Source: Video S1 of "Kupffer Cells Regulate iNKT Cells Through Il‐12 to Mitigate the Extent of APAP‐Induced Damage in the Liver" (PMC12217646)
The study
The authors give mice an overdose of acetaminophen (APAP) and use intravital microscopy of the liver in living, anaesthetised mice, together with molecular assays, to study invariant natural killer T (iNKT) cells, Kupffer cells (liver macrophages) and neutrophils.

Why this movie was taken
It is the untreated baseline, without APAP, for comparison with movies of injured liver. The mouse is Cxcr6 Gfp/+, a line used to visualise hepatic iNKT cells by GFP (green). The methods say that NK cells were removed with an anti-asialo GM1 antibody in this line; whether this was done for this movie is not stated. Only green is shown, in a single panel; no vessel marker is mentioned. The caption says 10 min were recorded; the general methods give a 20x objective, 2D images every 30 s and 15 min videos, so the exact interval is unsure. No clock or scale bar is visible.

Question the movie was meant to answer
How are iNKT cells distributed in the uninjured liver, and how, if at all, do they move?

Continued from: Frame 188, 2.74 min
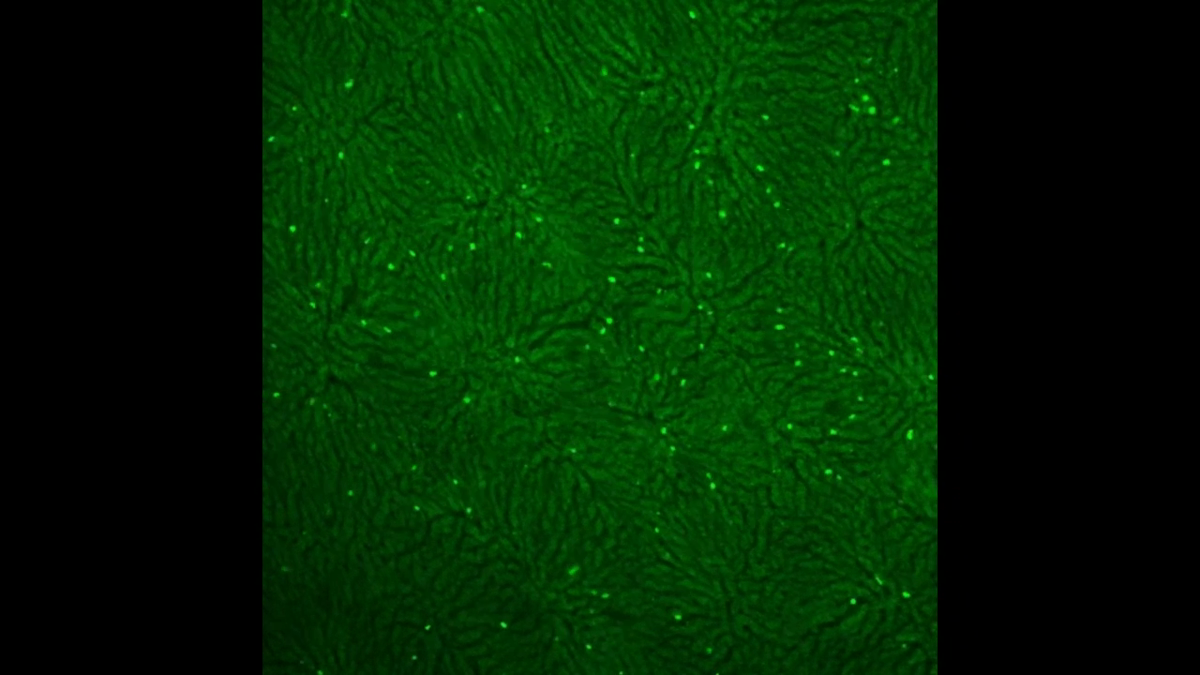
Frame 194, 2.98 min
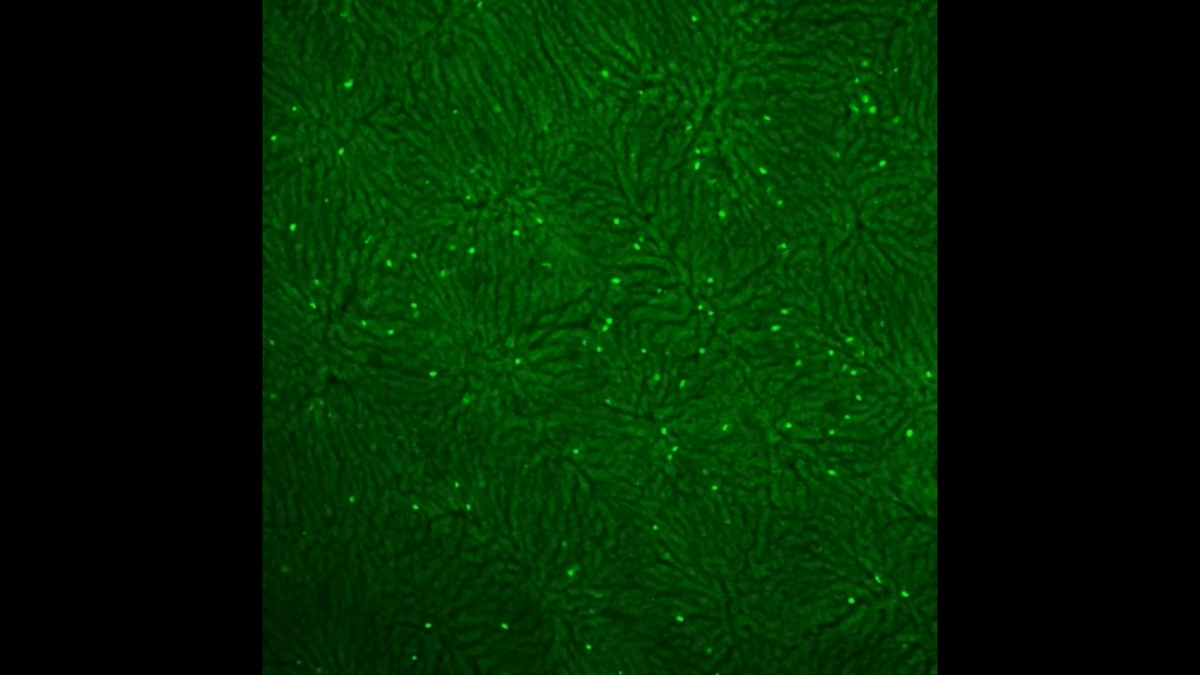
Most GFP-positive cells hold their posts, and so do most of the extra cells that came into view near venules in the last interval. About four in five of them are still visible, including most of those beside the venule left of and above the centre. Cells swept past in blood would be gone by now, so these newcomers are more likely residents of a neighbouring layer of sinusoids. A few do fade, among them the brightest cell below the left-hand venule, probably by sinking out of focus, though blood could have carried off single cells.

Crawling continues at its usual pace. Right of the centre, two neighbours draw apart in small, even steps, each by about two-thirds to a full cell length, one outward and the other toward the central venule. Opposed, graded shifts with the plates in register point to crawling rather than drift.

A third cell brightens gradually beside two at the lower-central venule, more like entry into focus than arrival. The upper cluster persists without growing, so recruitment remains unsupported.

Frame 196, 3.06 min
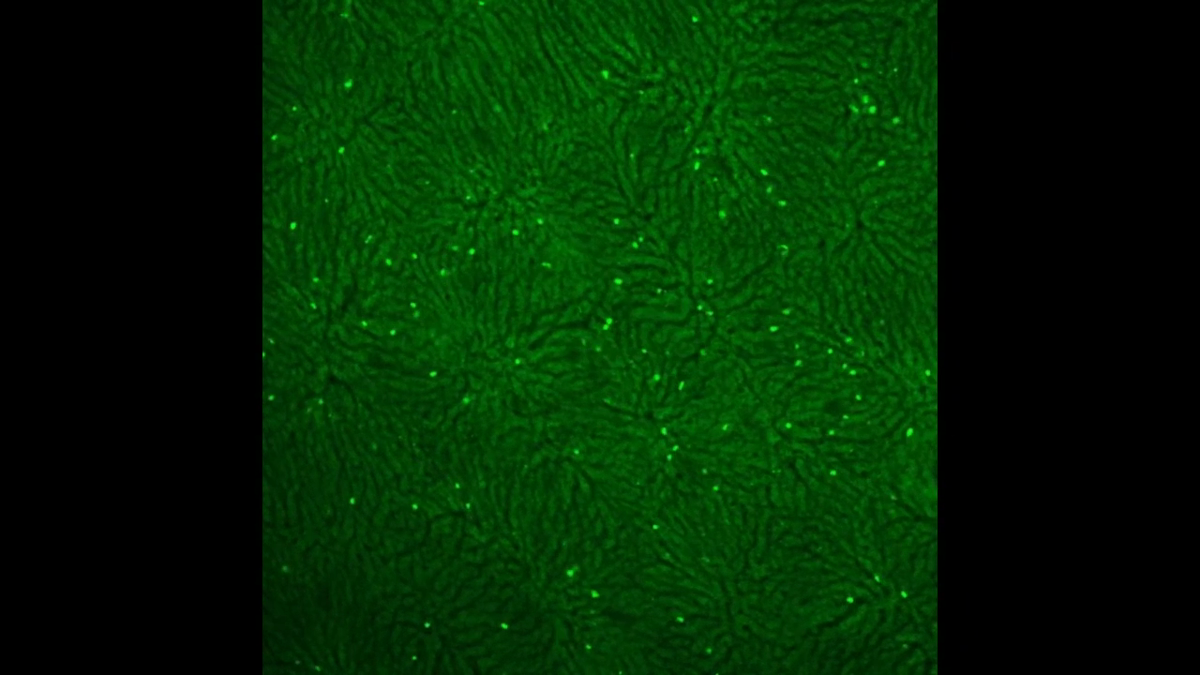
The GFP-positive cells hold their posts again, and the small groups come through this brief interval intact. The tight pair beside its venule keeps its spacing, and the three cells at the lower-central venule remain together. The recently seen third cell there is therefore probably a settled or slowly crawling cell rather than one swept past in blood.

One cell to the right of the centre changes from compact to a thin, hooked outline almost in place. A lymphocyte bending along a curved sinusoid wall, or extending a protrusion before moving, could look like this, but so could a partly out-of-focus cell.

Many cells change brightness in the same step, more of them brightening than dimming, and the plates brighten too, which fits a partial return toward the earlier imaging depth. Between two cells in the upper right, a faint third cell brightens where it already lay. The bright cell a few cell lengths from the upper cluster, and one beside a lower-middle cell, regain their signal at sites they held before the last depth shift. They are therefore residents coming back into focus rather than arrivals in blood, and the cluster itself does not tighten.

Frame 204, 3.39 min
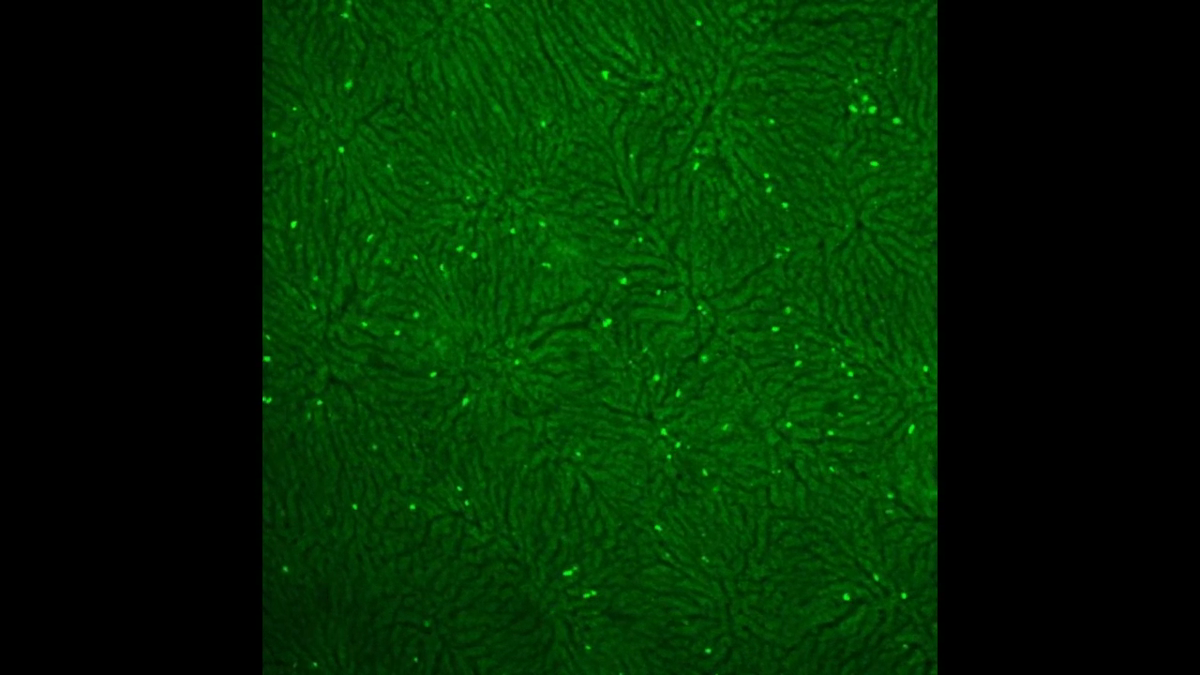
Individual GFP-positive cells keep crawling on their own headings while their neighbours hold still. An elongated cell above the lower-central venule creeps toward that venule by roughly a cell length, mostly in small steps. Beside the venule, one of the three cells edges slightly away while the other two hold, so the trio is a loose grouping, not a locked cluster. Left of the central venule, another cell inches toward it. With the plates in register, this again favours actin-driven crawling along sinusoids, with no common attraction.

Midway, several scattered cells vanish in one step, including a bright one at the lower right and one of two neighbours above the centre, and a compact cell blurs where it sits. A depth shift probably explains much of this, though some may have left in blood. The hooked cell later breaks into two small spots, so it may have been two cells, or one with a thin bridge, rather than a single bending crawler. The pair and the upper cluster persist without growing.

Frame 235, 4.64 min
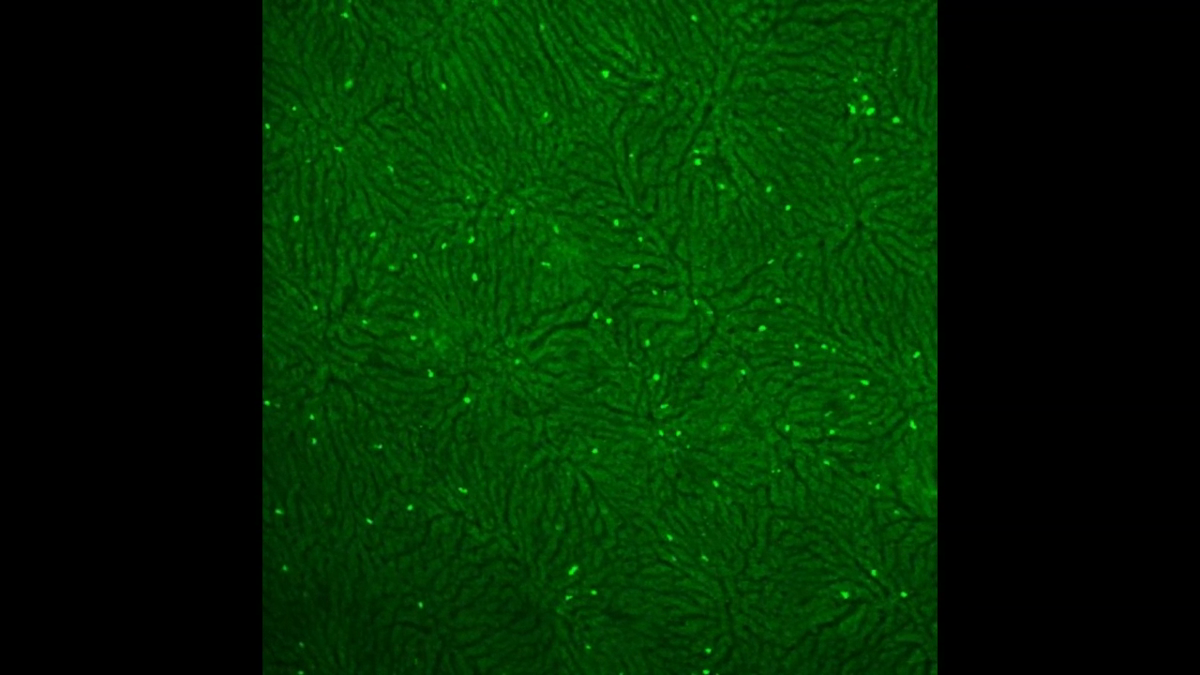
GFP-positive cells patrol more plainly over this longer interval, and close contacts between them prove temporary. About half of the cells that can be followed shift by more than half a cell length and a third by more than one, while the rest stay put. Near the centre, what looked like one two-lobed cell resolves into two, as one creeps away along the sinusoid while the other barely moves. Touching lymphocytes parting is likelier than division, since no rounded dividing cell precedes it.

Just above them, another cell lengthens and advances nearly three cell lengths in gradual steps. Below the upper cluster, a cell slides past by a similar distance without joining it, and a cell right of the centre crawls the same way only late, after a pause. Move-and-stop behaviour therefore occurs within single cells, so "resident" and "patrolling" are at least partly states rather than fixed types.

The elongated cell above the lower-central venule continues toward it, but the trio there rearranges rather than tightens. Other cells crawl in different directions while the plates stay in register. A cell appears abruptly near an upper venule, perhaps from another depth or blood, but recruitment remains unsupported.

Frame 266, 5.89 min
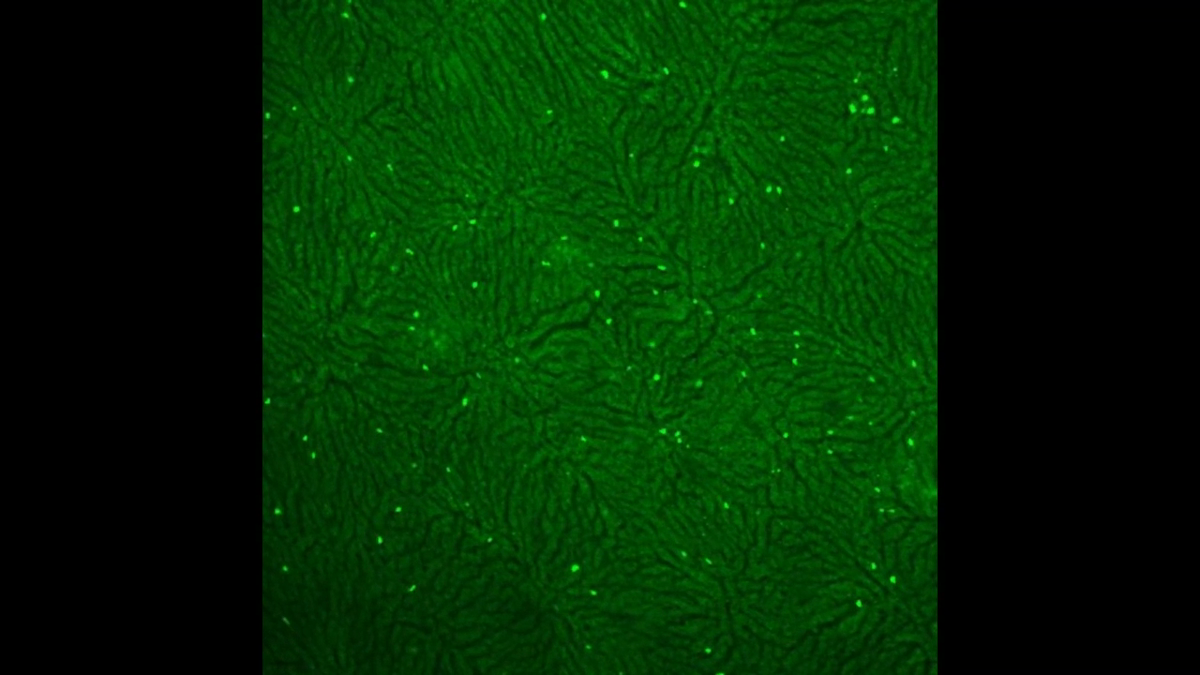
Crawling continues at its steady pace, with about half of the traceable GFP-positive cells moving and the rest nearly still, as in the previous interval of the same length. The best-traced cells cover three to four and a half cell lengths. Part of that distance comes from one doubled step soon after the start of the interval, when almost every mover jumps ahead together while stationary cells and plates stay put. A missing stretch of recording explains this better than a sudden burst of speed.

One cell, between two venules near the centre, creeps toward the venule on its right, in nearly even steps apart from that jump, and lengthens late. Another, below the lower-central venule, moves away from that venule just as steadily. If blood drains into these venules, the two are probably travelling with and against flow, again favouring active crawling.

Near the lower-right corner, two cells crawl on opposing headings while a third moves more slowly. A bright cell above the lower-central venule hardly moves, so stationary and patrolling states still coexist. Beneath the upper cluster, a cell creeps up to a settled neighbour, forming a new pair, but the cluster itself does not grow.

At the lower-central venule, one spot becomes two, perhaps a second cell entering focus. Late on, a crawler right of the centre vanishes as another cell appears below; a depth shift or loss to blood could explain it. Nothing indicates collective recruitment.

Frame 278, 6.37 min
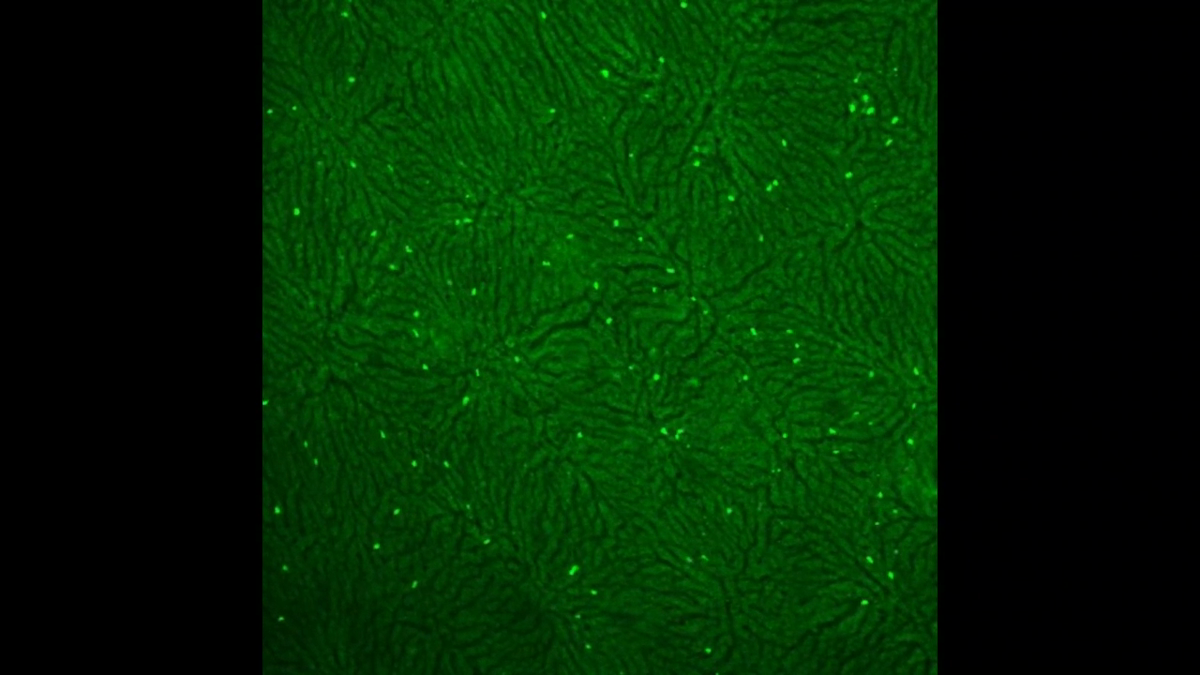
GFP-positive cells keep patrolling on separate headings, though in this shorter interval the clearest movers cover only about one to two cell lengths. An elongated cell just above and right of the centre creeps rightward, and another further left moves down toward the lower part of the field. A cell near the tip of the broad dark vessel and one farther right both edge upward. Their steps are small and graded while the plates stay in register, so actin-driven crawling remains the best explanation. Without a scale the pace can only be given in cell lengths, about two to three per labelled minute for the faster movers. For a lymphocyte of 8-10 µm that is of the same order as the average of about 10 µm/min reported for hepatic iNKT cells (PMC4438604), but only if the time labels are right.

In a close pair in the upper right, one cell slides around its settled neighbour, showing that proximity does not lock cells together. The lower-central trio also rearranges without tightening. A cell right of the centre dims almost in place, more like sinking out of focus than washing away.

The upper cluster does not tighten, although a cell appears just below it, so patrol without recruitment still describes the baseline.

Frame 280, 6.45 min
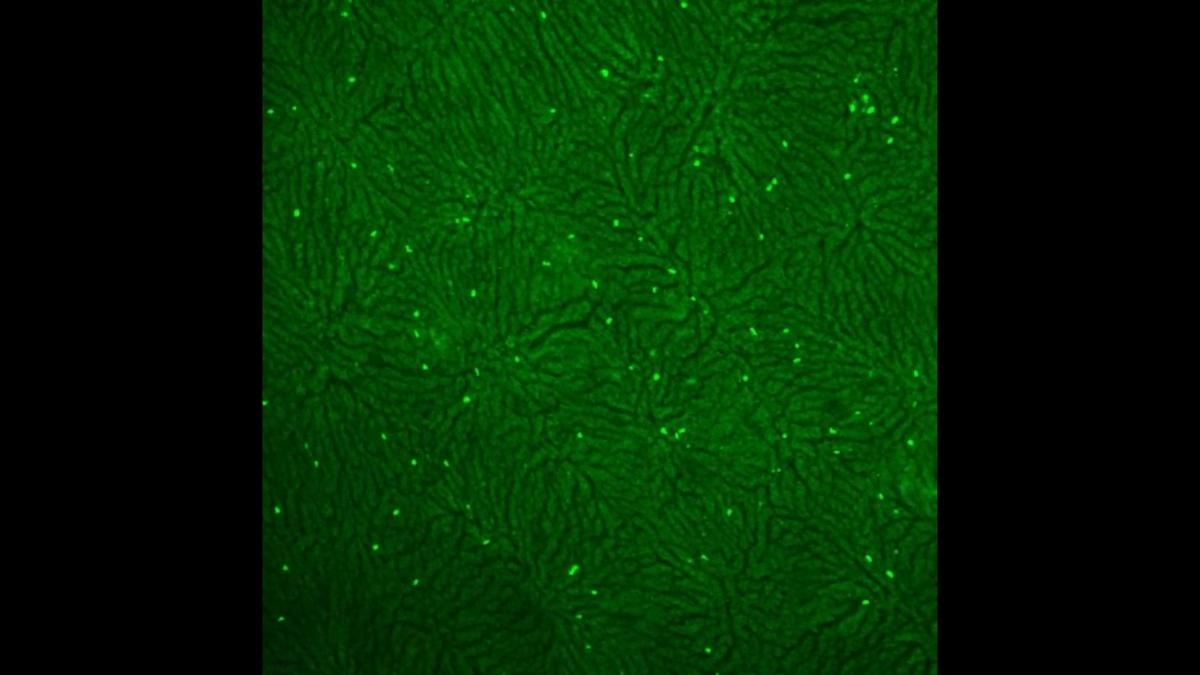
The GFP-positive cells mostly stay at their posts over this brief interval, as expected if they crawl only slowly. Almost all of them match one to one while the plates stay in register, so blood flow is not replacing the population. The upper cluster keeps its arrangement.

A few cells make sub-cell-length adjustments. Right of the centre, the uppermost of a small group edges toward its left-hand neighbour while the two below it hold, which tissue drift would not explain. One of those two looks flatter and more elongated in place, perhaps a lymphocyte adjusting its shape to the sinusoid before a step. In the lower-central trio, one cell sits slightly farther from its neighbour, again suggesting a loose grouping.

Farther right, a compact cell fades to a faint trace almost where it sat, and a few others dim elsewhere. This probably reflects a small depth change, although loss into blood cannot be excluded. Recruitment remains unsupported.

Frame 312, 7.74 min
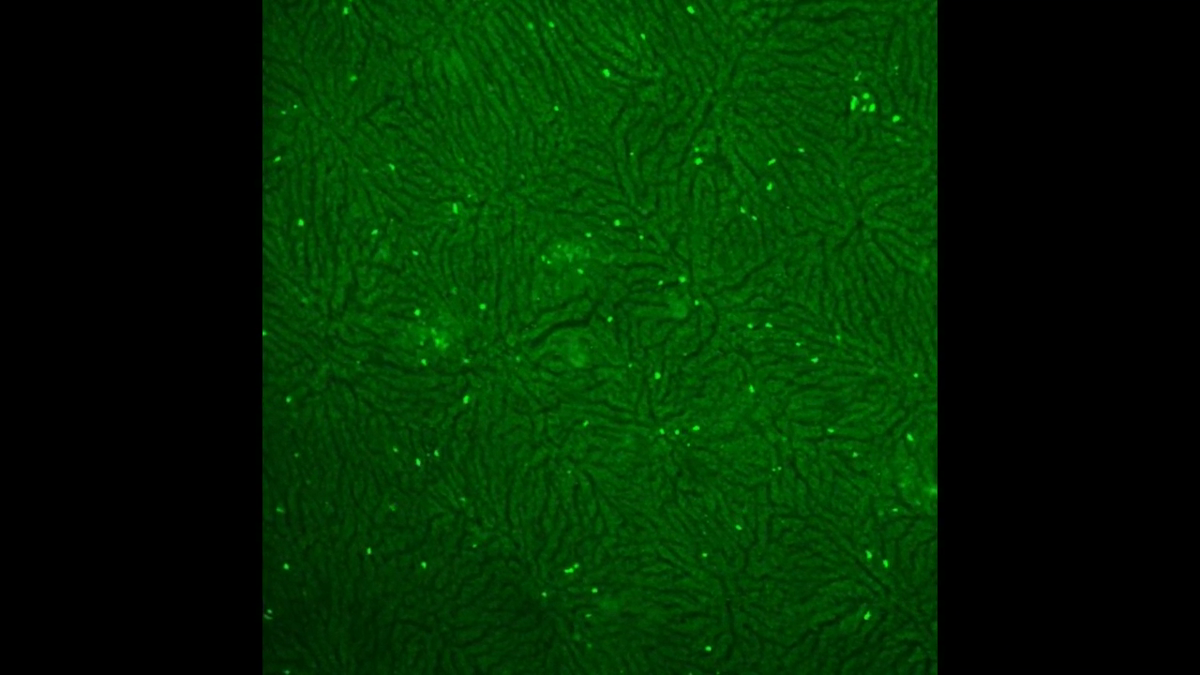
GFP-positive cells continue to part, meet and patrol as individuals, showing how contacts turn over without recruitment. In the close pair in the upper right, the cell that had been sliding around its neighbour now leaves it, advancing about three cell lengths while the neighbour holds.

Just to their left, two cells approach each other in small steps. One moves away from the nearby venule and the other toward it, until they lie only a couple of cell lengths apart. If blood drains into that venule, one is probably crawling against the flow, so blood cannot be carrying both. They may simply be meeting along nearby sinusoids, since no contact or attraction is evident.

A cell near the broad dark vessel's tip creeps away, and the lower-central trio spreads out. Hazy, granular patches brighten over the plates, more likely near-surface autofluorescence entering focus than reporter activation. The upper cluster's core looks brighter, but no cell is seen crawling into it.

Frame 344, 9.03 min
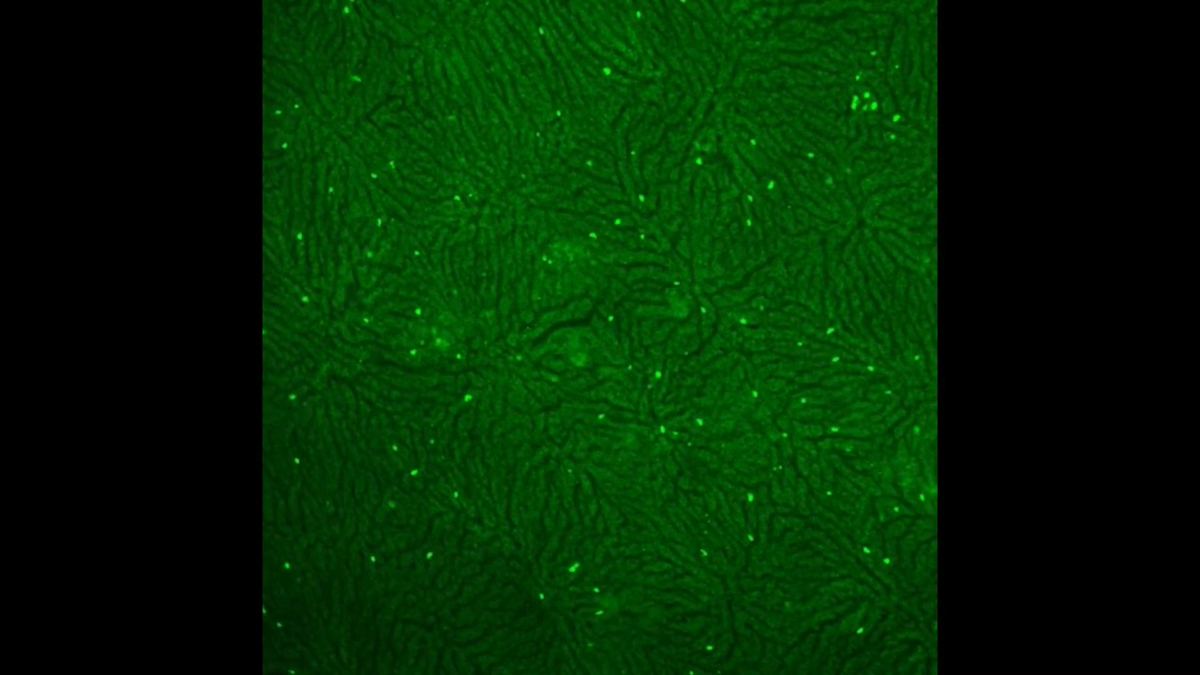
GFP-positive cells go through a full encounter here, meeting, lying side by side and parting. The two cells seen approaching each other, between the upper-right pair and the central venules, come together within about half a minute. They then slide past each other and separate in opposite directions by several cell lengths. Contact without lasting arrest fits a chance meeting during patrol better than stable adhesion or activation-induced stopping, although brief signalling cannot be excluded.

Elsewhere, crawling continues on mixed headings. One cell creeps toward the lower-central venule, another edges away from the central venule, and two neighbours right of it move slowly toward it, probably along sinusoids. The lower-central trio loses definition as its middle member dims almost in place.

Midway, one cell beside the central venule vanishes and others appear to its right and below in one step, so depth change or blood transport remains possible. The hazy patches fade again, further weakening reporter activation as their cause. The upper cluster's core persists, without visible convergence on it.

